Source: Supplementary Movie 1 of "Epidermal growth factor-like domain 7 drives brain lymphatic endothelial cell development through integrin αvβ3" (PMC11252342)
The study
The authors made an egfl7 mutant (13-bp deletion in exon 3, made by CRISPR/Cas9) and examine brain lymphatic endothelial cells (BLECs), individual cells with lymphatic gene expression that lie over the brain surface, in living zebrafish embryos and larvae.

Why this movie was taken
It is a side-by-side comparison of wild type (left, WT) and egfl7 mutant (right, egfl7 mut). Both carry Tg(lyve1b:DsRed; kdrl:DenNTR): red is the lymphatic reporter used to follow BLECs, green is the blood vessel reporter. The matching figure covers brain vessels at two depths: the choroidal vascular plexus (lower middle layer) and the mesencephalic vein (top layer). Live confocal z-stacks, taken every 2 h, run from 66 to 122 h post-fertilization; the printed clock gives hours:minutes after 66 h (00:00 to 56:00). The file repeats many frames. White arrows and arrowheads were added by the authors. Scale bar 50 µm.

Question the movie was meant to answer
Where are the red cells over time, how do their position and extent change relative to the green vessels, and does this differ between wild type and mutant?

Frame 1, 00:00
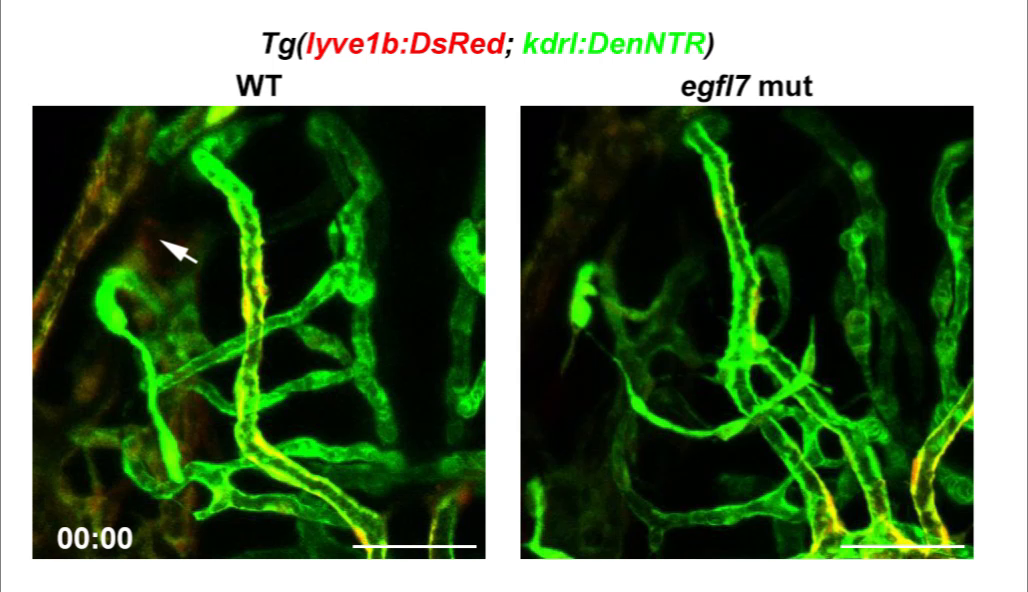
Brain lymphatic endothelial cells (BLECs) are being followed as they settle over the larval brain. In other zebrafish work, they bud from venous endothelium of the choroidal vascular plexus at about 2.5 days, guided by Vegfc/Vegfd–Vegfr3 signalling, then migrate along meningeal veins such as the mesencephalic vein. They remain single cells without a lumen, take up macromolecules and supply pro-angiogenic factors to nearby vessels. Egfl7 is a secreted, matrix-associated factor made largely by endothelium, so the mutant tests whether BLEC emergence or spread requires it.

At 66 h, blood vessels are already tubular in both fish, with kdrl reporter lining dark lumens, but the network is still growing: the mutant has a slender, pointed endothelial process crossing its vessels, probably an angiogenic sprout. lyve1b reporter is mostly on the walls of large vessels, coinciding with kdrl. Because veins also express lyve1b, this overlap probably marks venous endothelium rather than BLECs. In wild type, the arrow marks faint lyve1b signal beside the lateral vessel, possibly an early BLEC; the mutant shows no comparably distinct cell, only dim lateral signal. Neither fish has obvious BLECs along the central vein. The vessel layouts differ, but one fish per genotype cannot separate mutation from individual variation.

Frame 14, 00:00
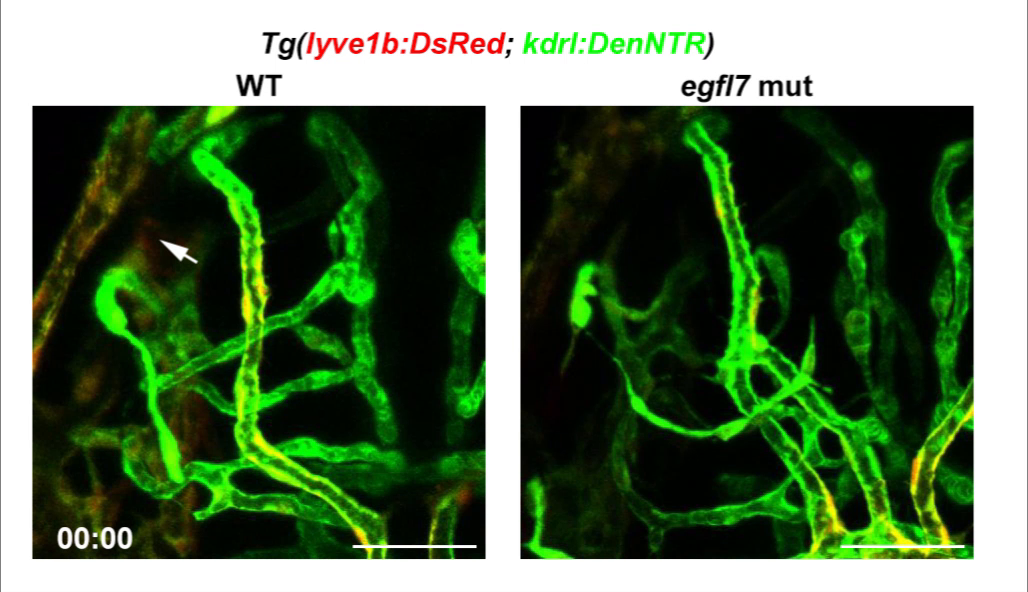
Neither fish has moved on: the clock still reads 66 h and the same time point is being repeated, so the unchanged vessels and lyve1b-positive cells say nothing about whether BLECs are migrating or stationary. The starting state therefore stands. The wild type has only a faint lyve1b patch at the arrow, next to the large lateral vessel and apart from the strongly kdrl-positive tubes, while the mutant has no equally distinct patch. That patch is dim and has no clear cell outline, so it could be an early BLEC whose reporter is still building up, or lyve1b-expressing tissue lying deeper. If it is a BLEC, it should brighten, separate from the vessel wall and extend along a vessel at later time points.

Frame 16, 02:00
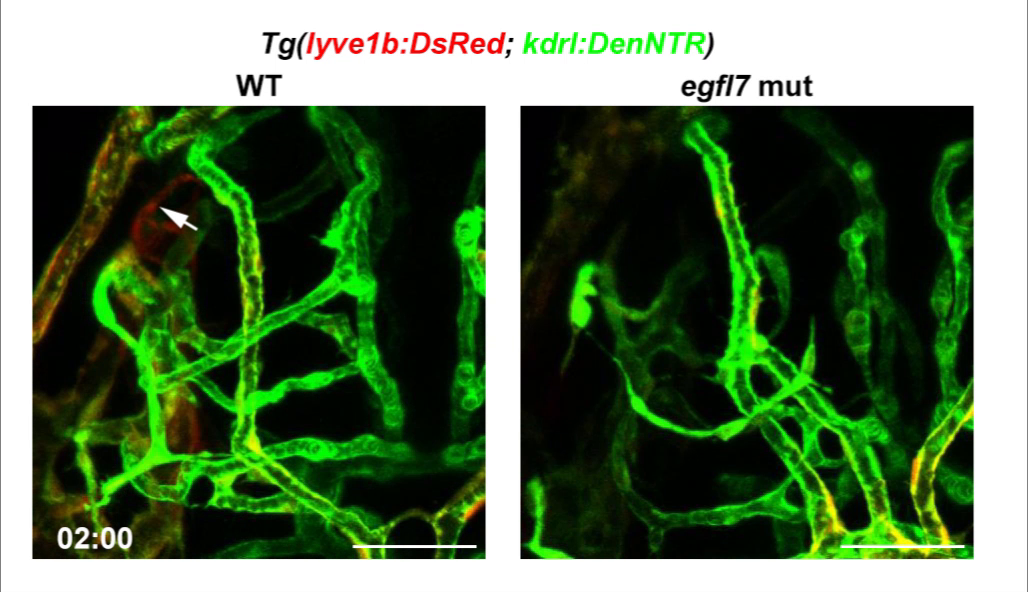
In wild type, lyve1b-positive cells are now resolving beside the large lateral vessel. The faint patch at the arrow has become thin, curved strands enclosing a dark space, with little kdrl signal. Low kdrl alongside lyve1b favours early BLECs separating from venous endothelium over vein wall. However, the whole wild-type view is sharper, so a shift in imaging depth could account for some of the gain, and migration is not yet shown. No separate lyve1b-positive cell lies along the central vein.

The blood vessels are remodelling too. The thick kdrl-positive process that ended bluntly near the lower vessels now splits at its base into arms reaching both ways, probably a sprout contacting neighbours to form a connection. A spiky outgrowth on the medial vessel suggests new filopodia.

The mutant image is identical to the previous one, down to its sprout, so it is probably a held frame and not evidence of arrested BLECs.

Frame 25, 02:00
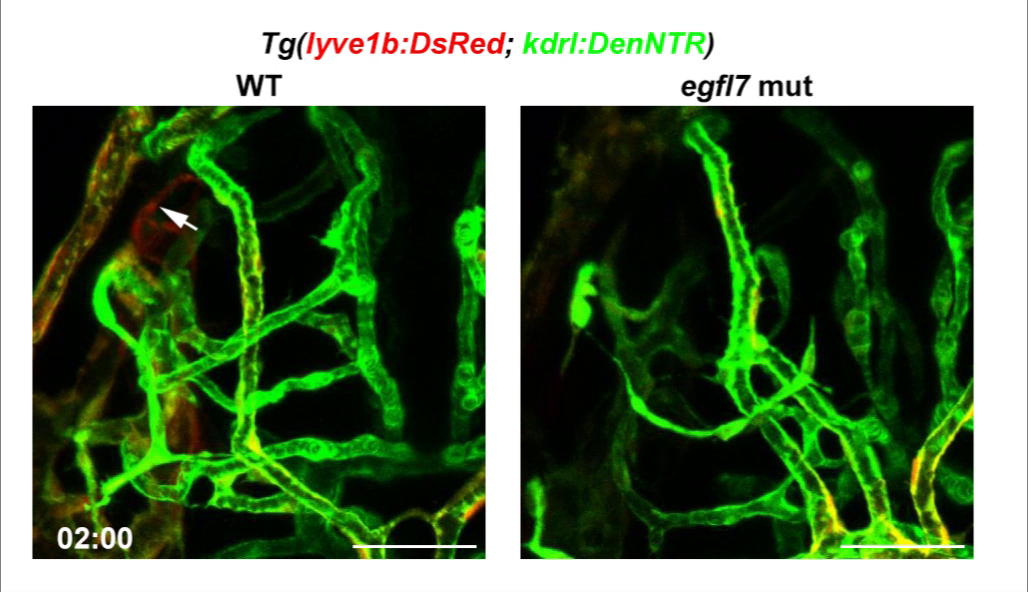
Neither fish has advanced: the clock still reads 68 h and the same time point is held in both genotypes, so the unchanged vessels and lyve1b-positive cells say nothing about BLEC speed or arrest.

The held view does sharpen the reading of the wild-type cells at the arrow. The lyve1b-positive strands form a loop that meets, at its lower end, a vessel carrying both lyve1b and kdrl reporter, while a thin strand reaches from its other end toward the bend of the central vein. That arrangement would fit BLECs emerging from venous endlothelium and sending a process ahead, but a single projected stack cannot show whether the loop is joined to that vessel or only overlies it, and a deeper, kdrl-poor lyve1b-positive vessel wall remains possible. If these are migrating BLECs, the strand should lengthen or its cell body should shift at the next 2 h step. The mutant still shows no comparable loop.

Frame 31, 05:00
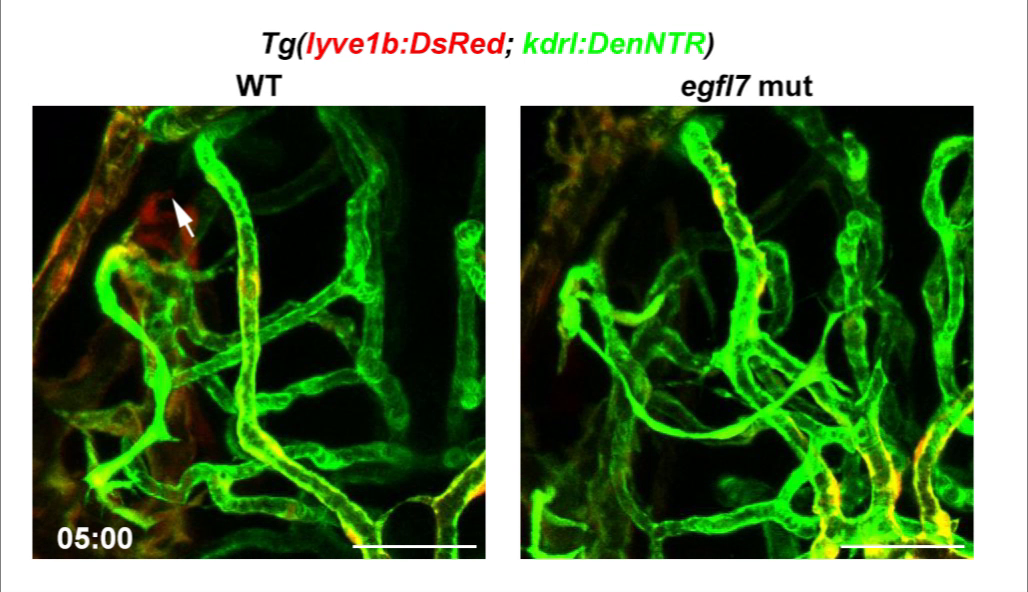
In the mutant, blood vessels are actively sprouting, so loss of Egfl7 has not stopped angiogenesis here. The slender kdrl-positive sprout has thickened the thread at its lateral end, and its pointed tip now extends to the neighbouring vessel with fine filopodia, probably making contact before a lumen opens. Another blunt sprout rises from the lower vessels, and filopodia bridge toward the central vein. The view is also brighter, so some faint branches may only be better exposed. This change supports the earlier mutant view having been a held frame.

In wild type, the putative BLECs have drawn back. The fine lyve1b-positive strand that reached close to the bend of the central vein is gone, its end now about 10 µm nearer the lateral vessel, and the loop has condensed into a broader, kdrl-poor patch with a short projection at the arrow. The strand was therefore probably an exploratory process, retracted without cell content following it. A kdrl-positive sprout with filopodia now points from the lateral vessels toward the central vein. Nearby vessels are simplifying: the medial outgrowth's spikes are gone and a lower cross-link has disappeared, probably through retraction or pruning. The mutant still shows no distinct BLEC.

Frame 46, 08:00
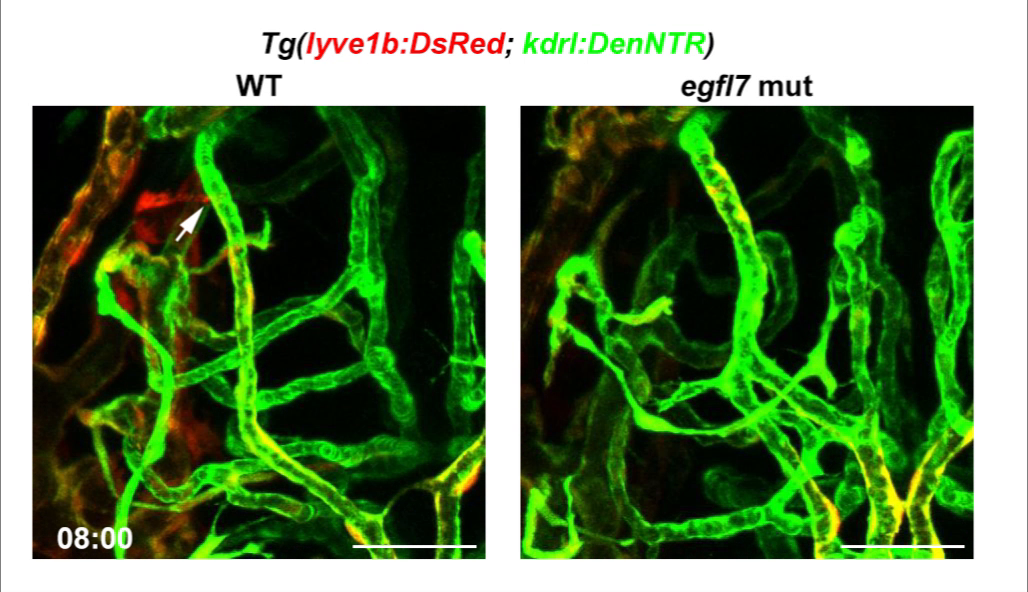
In wild type, the putative BLECs have become directional. The lyve1b-positive patch beside the lateral vessel is brighter and sends a kdrl-poor process medially, its tip now at or over the central vein where the arrow points. Such polarized extension strengthens the BLEC reading over deeper vein wall. Vegfc/Vegfd–Vegfr3 signalling probably guides it, as in other zebrafish work, but the projection cannot prove contact with the vein. Much of the patch remains in place, so this is extension more than whole-cell relocation.

Blood vessels keep building connections in both fish. A wild-type kdrl-positive sprout now crosses the central vein and ends in a forked tip. In the mutant, the blunt sprout from the lower vessels now appears continuous with the vessel above, probably by anastomosis, while the slender sprout's broad node has grown a downward arm.

Mutant angiogenesis therefore continues. Besides dim lateral lyve1b signal, a very faint, kdrl-poor lyve1b strand now lies between the lateral vessels and the central vein. It could be a first BLEC process or lyve1b-positive tissue lying deeper, and it is far weaker than the wild-type process.

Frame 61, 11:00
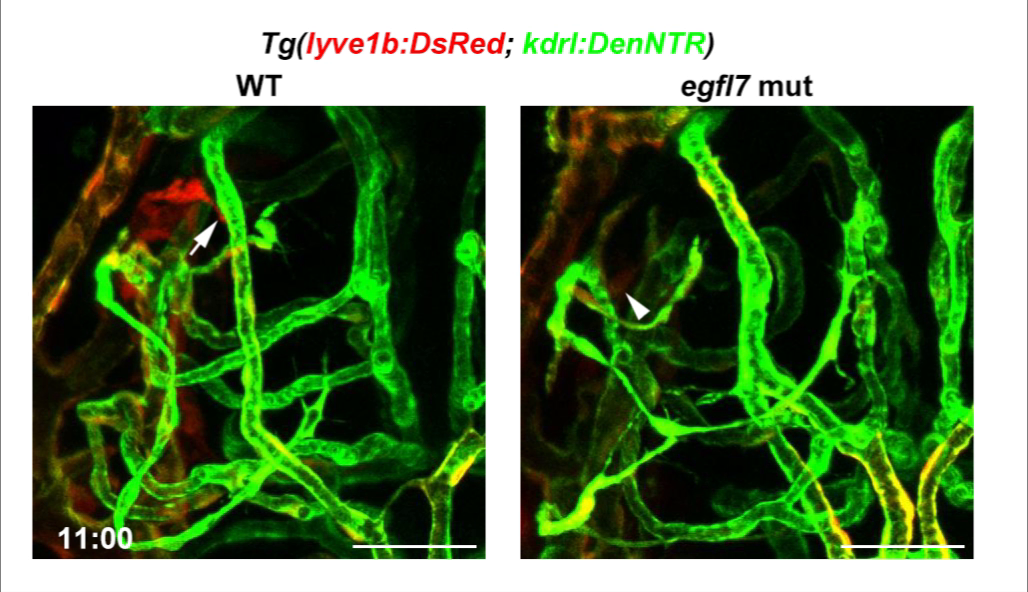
In wild type, the putative BLECs keep extending toward the central vein. The lyve1b-positive patch is brighter and broader, and its kdrl-poor leading process now bends along the vein's edge at the arrow instead of merely pointing at it. This would fit a BLEC turning to use the vein as a track, although contact is unproven in projection. The rear remains beside the lateral vessel, so the cells still span both sites.

In the mutant, the arrowhead marks dim, kdrl-poor lyve1b signal among the lateral vessels. It could be an early, weakly expressing BLEC or deeper venous wall. It has no clear outline or process toward the central vein, so BLEC emergence here looks reduced or late, not provably absent.

Mutant vessels remain highly active: the lateral sprout has lengthened and turned upward, while the slender connection has a thick new arm reaching the lower lateral vessels. Wild type also gains a branched, filopodia-bearing sprout. The BLEC difference therefore does not simply reflect stalled angiogenesis.

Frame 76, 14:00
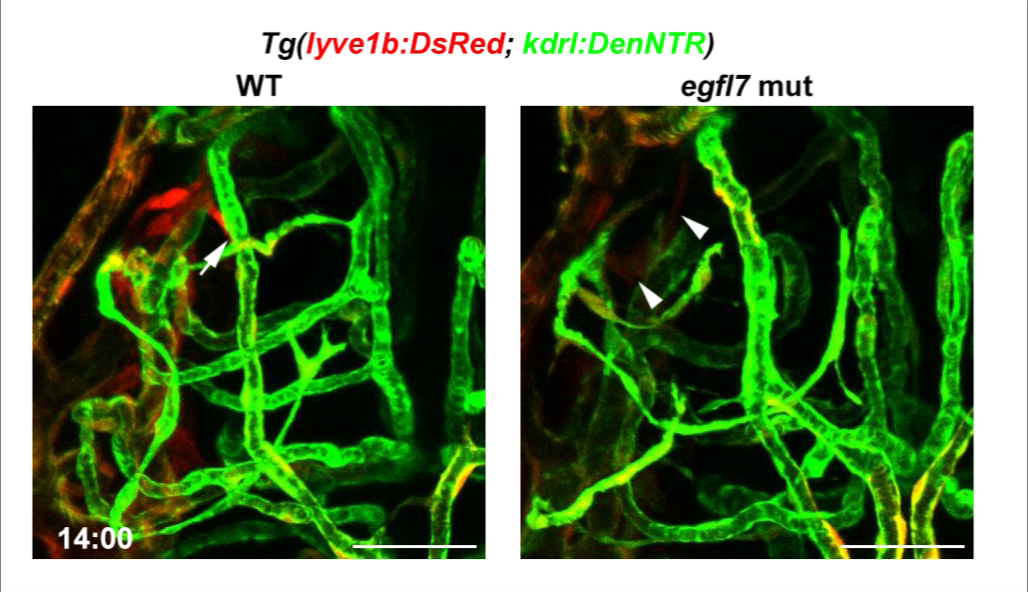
In wild type, the putative BLECs are elongating along the central vein. The broad lyve1b-positive patch has drawn out into slender, spindle-like strands, and the kdrl-poor leading process has advanced a little farther down the vein's edge to the arrow, where a blood-vessel sprout crosses. This strengthens the vein-as-track reading, although the brightest signal still trails behind.

In the mutant, the second arrowhead marks a thin, very faint lyve1b-positive strand between the lateral vessels and the central vein, besides the dim patch seen earlier. It may be a weakly expressing BLEC process, so BLECs look sparse or delayed rather than absent. It does not clearly reach the vein.

The wild-type sprout crossing the vein now spans to the medial vessel, probably anastomosing. The mutant's slender sprout instead runs alongside its medial vessel and ends in a free, pointed tip, so its earlier apparent contact was transient or only overlap. A side branch has straightened toward the same vessel, and a short, spiky sprout now rises from the lower branch, showing that this endothelium is still exploring.

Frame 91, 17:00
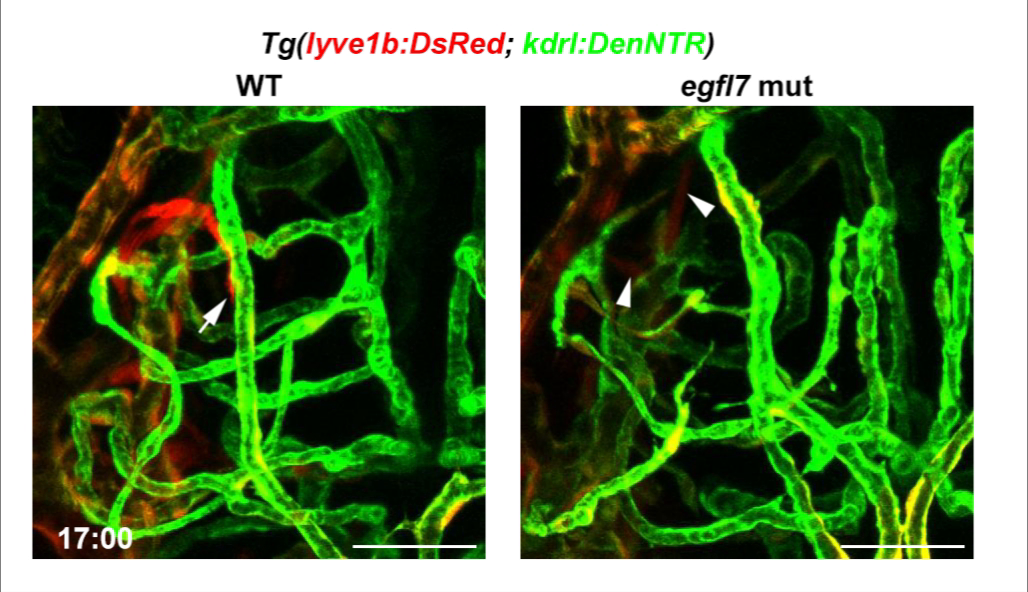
In wild type, the putative BLECs are now following the central vein. Their kdrl-poor leading process has passed the crossing blood vessel and lies along the vein's lateral edge down to the arrow, roughly 25 µm farther in about 3 h. The bright rear forms an arch back to the lateral vessel, so the cells are still extending from there rather than having moved away as a group. This edge-bound advance supports the vein-as-track reading, probably through venous guidance cues or matrix. The front is only a thin process, so the cell body has yet to follow.

In the mutant, the strand at the upper arrowhead is longer and clearer, spanning about 40 µm, but it remains dim and separate from the vein. The lower patch is still faint. This favours weak or delayed BLECs over complete absence.

Blood vessels keep maturing in both fish. The wild-type crossing vessel now shows a lumen, and the forked sprout has resolved into a smooth connection. The mutant's lateral sprout now reaches the edge of the central vein by a thin bridge, its medial sprout appears to join the medial vessel, and the spiky sprout on the lower branch has lengthened to a fine point.

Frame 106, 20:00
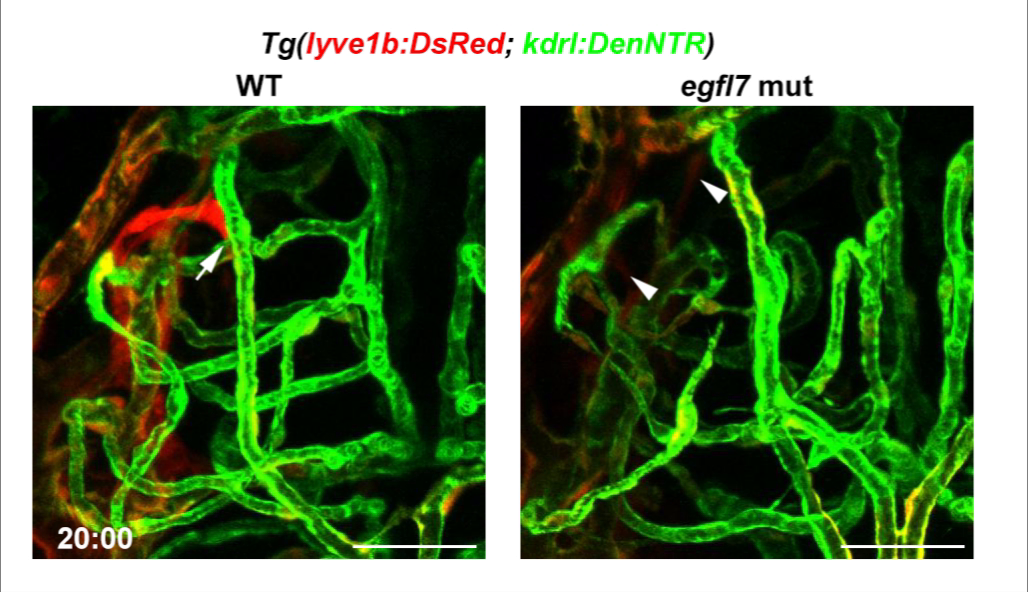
In wild type, the putative BLECs have pulled back their leading process while gathering at the central vein. The thin lyve1b-positive extension along the vein's edge is gone, and the cells now end about 20 µm farther back, at the arrow, in a broad, bright wedge against the vein. The shortened front and fuller contact zone suggest a retracting, exploratory protrusion as cell content moves forward. lyve1b signal beside the lower lateral vessel is also stronger and more continuous, which could be further BLECs or venous wall.

In the mutant, both marked strands remain thin and dim. The upper one is fading from its lower end while its upper end, toward the top of the central vein, is somewhat brighter, which would fit a process being drawn back that way. BLECs have not visibly gained ground along the vein.

Mutant angiogenesis nevertheless progresses: the medial sprout now curves smoothly into the medial vessel with a dark lumen and has lost its side spikes, supporting completed anastomosis. The lower sprout is longer and thicker, but its tip is still free.

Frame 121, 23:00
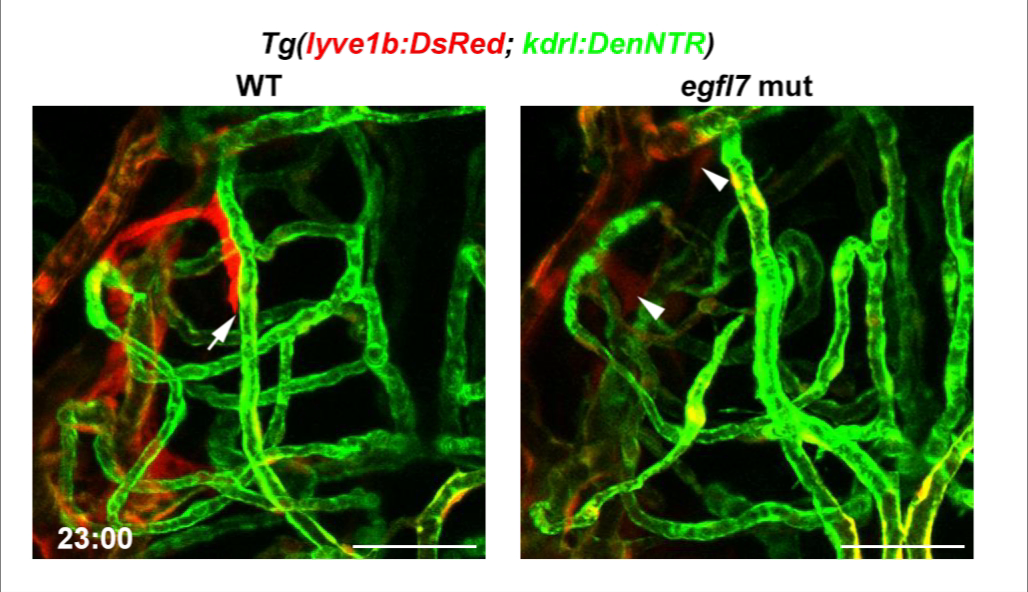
In wild type, the putative BLECs have resumed their advance along the central vein, this time as a thick, bright body instead of a thin process. The lyve1b-positive, kdrl-poor front now hugs the vein's lateral edge about 25 µm beyond its last position, ending at the arrow, while the arch back to the lateral vessel has thinned. This supports the earlier idea that cell content follows after exploratory protrusions, with the vein as track. The cells still trail to their lateral origin, so they have not detached.

In the mutant, the upper strand has shortened to a tapered, brighter remnant beside the upper end of the central vein. This looks more like a process withdrawing toward that end than a cell simply fading. lyve1b signal near the lower arrowhead is broader but diffuse. It lacks a cell outline or a process toward the vein, so it could be weak BLECs or deeper tissue.

Mutant endothelium keeps building: the lower sprout is thicker, and its tip now lies beside the central vein near a fine bridging vessel, probably seeking anastomosis, although fusion is not evident. The spur at the lower vein junction has shrunk, suggesting retraction.

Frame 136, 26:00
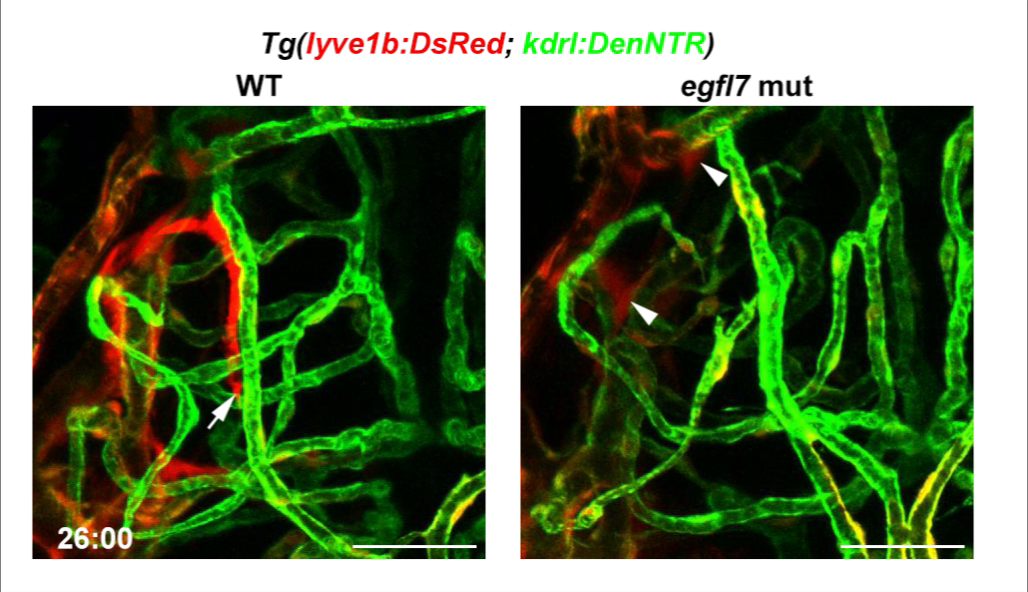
In wild type, the BLECs are migrating steadily along the central vein. The lyve1b-positive, kdrl-poor front has moved about 30 µm farther down its lateral edge to the arrow, while a continuous band still arches back to the lateral vessel. This looks like a chain or a greatly stretched cell spanning the route; without nuclei or cell borders, the number of cells is uncertain. Farther down, lyve1b signal has sharpened into a band extending from the lateral side toward the vein's base, possibly a second BLEC route. A separate faint lyve1b-positive patch has also appeared beside the vein's upper end, above the arch.

In the mutant, lyve1b signal is more compact at both arrowheads, the upper as a small patch where the shortened strand ended, beside the upper vein. Its position resembles that of the new wild-type upper patch. Neither mutant patch extends along the vein, so BLECs appear sparse and poorly advanced rather than clearly absent.

Mutant endothelium is still migrating: the lower sprout's bulging cell body, carrying both reporters, has moved about 20 µm forward. Its tip has forked, with one arm reaching the central vein, probably starting anastomosis. The BLEC deficit thus persists despite active angiogenesis.

